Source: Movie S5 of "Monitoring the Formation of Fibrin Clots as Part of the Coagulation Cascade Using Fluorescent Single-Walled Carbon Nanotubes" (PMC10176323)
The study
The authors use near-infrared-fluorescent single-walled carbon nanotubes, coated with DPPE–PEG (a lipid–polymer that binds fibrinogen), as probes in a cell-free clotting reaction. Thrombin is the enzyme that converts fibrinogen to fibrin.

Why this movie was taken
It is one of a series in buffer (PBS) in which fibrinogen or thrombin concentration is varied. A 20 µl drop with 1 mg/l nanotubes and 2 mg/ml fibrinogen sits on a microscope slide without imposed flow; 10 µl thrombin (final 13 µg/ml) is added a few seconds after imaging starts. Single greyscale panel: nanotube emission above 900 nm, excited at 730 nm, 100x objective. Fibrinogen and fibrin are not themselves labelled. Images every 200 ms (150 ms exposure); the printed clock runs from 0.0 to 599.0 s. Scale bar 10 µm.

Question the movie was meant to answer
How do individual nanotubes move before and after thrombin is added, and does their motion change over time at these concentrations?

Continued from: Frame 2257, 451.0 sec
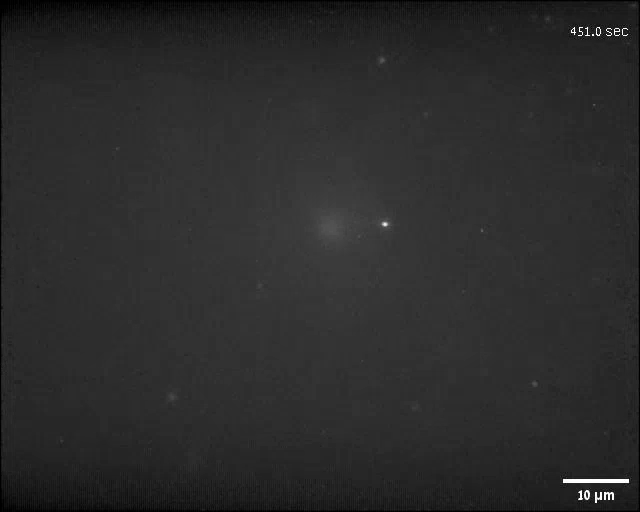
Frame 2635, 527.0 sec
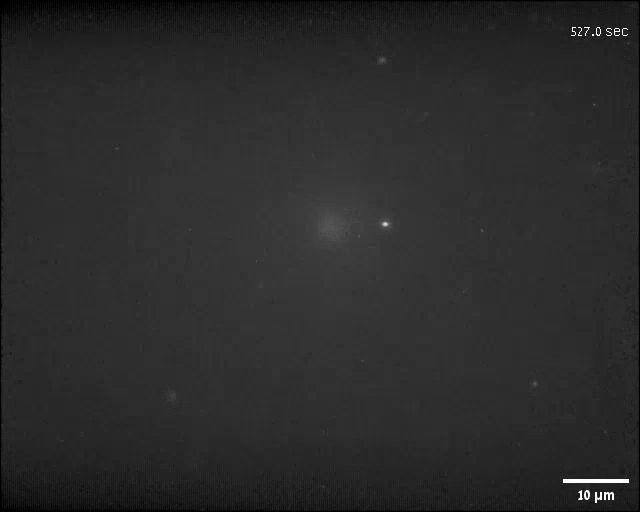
The fibrin gel stays set and mechanically quiet for another 76 seconds. The bright bundle, the top nanotube and the brighter lower-right one keep their places within about 0.2 µm, and the lower-left one ends about 0.3 µm away.

The faint nanotube below and to the left of the glow flickers but never strays more than about half a micrometre from the place it has kept since clotting, so it is lastingly confined and probably rocks in depth.

Most other changes are dimming in place: the lower-left nanotube weakens, and the blur to the left of the brighter lower-right one fades almost to background. With few tubes brightening in return, my case for purely local depth shifts is weaker. Slow settling of the gel, or scattering by thickening fibres, fits about as well. The bundle, although dimmer than in the first minutes, keeps its light steady through this interval, which argues against a general loss of excitation here; it could be stuck to the glass.

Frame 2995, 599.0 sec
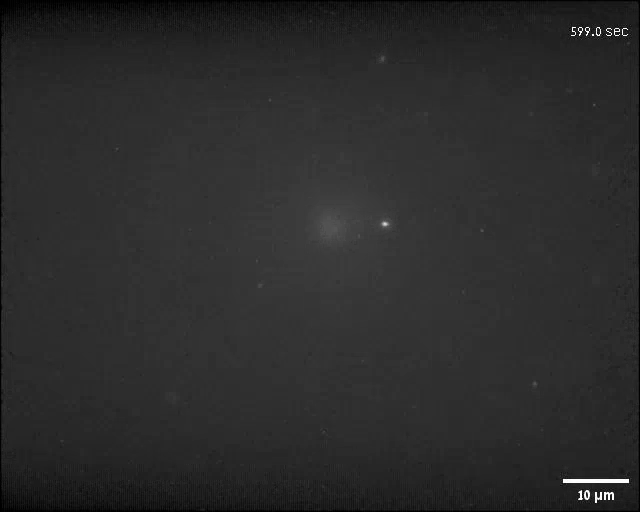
The fibrin gel remains set to the end of the recording, with no flow, contraction or breakdown over the last 72 seconds. The bright bundle and the brighter lower-right nanotube stay within about 0.1 µm, and the top one wobbles by only about 0.2–0.3 µm.

The lower-left nanotube fades into a faint, broad blur without travelling, which suggests it has moved or tilted out of focus rather than bleached. The one below and to the left of the glow instead flickers in place and is compact and clearer at 551 s and 599 s, so it is probably still rocking in a soft hold. These opposite changes again favour local depth shifts, although scattering by thickening fibres could contribute to the overall dimming. A companion recording in which the tubes never became fixed loses visible tubes at least as strongly, so dimming by itself is not a sign of fibrin.

Across the movie, free diffusion gave way to confinement within about ten seconds of the presumed thrombin addition, firmed over the next several seconds, and then held for more than nine minutes. Only the few tubes still in focus report this, and the bundle may be stuck to glass.

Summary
Thrombin converts soluble fibrinogen into fibrin monomers, which from other work assemble into protofibrils and a branched, water-filled gel. Fibrin is unlabelled here, so the nanotubes report it only through their motion. From 0 to 22 s the drop was liquid, and nanotubes wandered or left focus within seconds. The lasting fall in background light at 23 s and the loss of all distinct nanotubes at 24 s probably mark the thrombin addition. Companion recordings show the same fall within a few seconds of this time, and in one of them the tubes then kept moving freely, so the addition alone does not stop them. Nanotubes reappeared at 25 s, mainly on the right. By 28–32 s about half held their positions from one second to the next, and by 41–45 s nearly four in five. One near the top was seen travelling several micrometres from 35 s and stopping by 39 s; another appeared at lower right at 81–82 s and stayed. The hold lasted to 599 s without visible flow, contraction or breakdown, as expected without platelets or lytic enzymes, while many nanotubes faded in place.

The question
The movie answers the main point clearly: nanotubes diffuse freely before thrombin and become confined afterward. Before it, only one to three in a hundred lay within 0.5 µm of a nanotube position one second later, about what chance gives. None of the bright nanotubes at 0 s is in place at 22 s, whereas at 35 and 224 s the bundle, the lower-left nanotube and several fainter ones coincide within about 0.5 µm. The bundle and the brighter lower-right nanotube also match between 224 and 599 s.

Motion does change over time. Confinement starts within a few seconds of the presumed injection, is patchy at first, and tightens over roughly the first 15–20 s: the lower-left nanotube's typical one-second step falls from about 0.4 to 0.2 µm. Later change is slight. The addition is inferred, few tubes stay in focus, and some may be stuck to glass. One movie cannot show concentration dependence.

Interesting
Nanotubes are held to different degrees. From 40 to 60 s the bundle's one-second steps are a few hundredths of a micrometre, while the top and lower-left nanotubes move about 0.2 µm. Pore size, tethering, tube size or glass contact could explain this. The difference is fairly certain, its cause is not. Track size-sorted tubes in three dimensions within labelled fibrin, and repeat with a coating that does not bind fibrinogen.

After injection, nanotubes remain sparse on the left from 25 s onward, although the left held about two-fifths of them before. Gelation may have outrun mixing and locked in a concentration gradient; confidence is low, since focal tilt could look similar. Add labelled thrombin, map the whole drop, and compare rapid premixing.

Many trapped nanotubes fade without travelling (149–599 s), and even the bundle loses about half its light between 38 and 451 s, then stays steady. The gel may settle, fibres may thicken and scatter light, or bound protein may alter emission: fibrinogen dims this coating by about 80% in other work (PMC4729864). Visible tubes also dwindle in a companion recording where they never stop moving, so the cause may have nothing to do with the gel. Combine z-stacks, turbidity and spectra, with immobilised tubes lacking thrombin as a control.

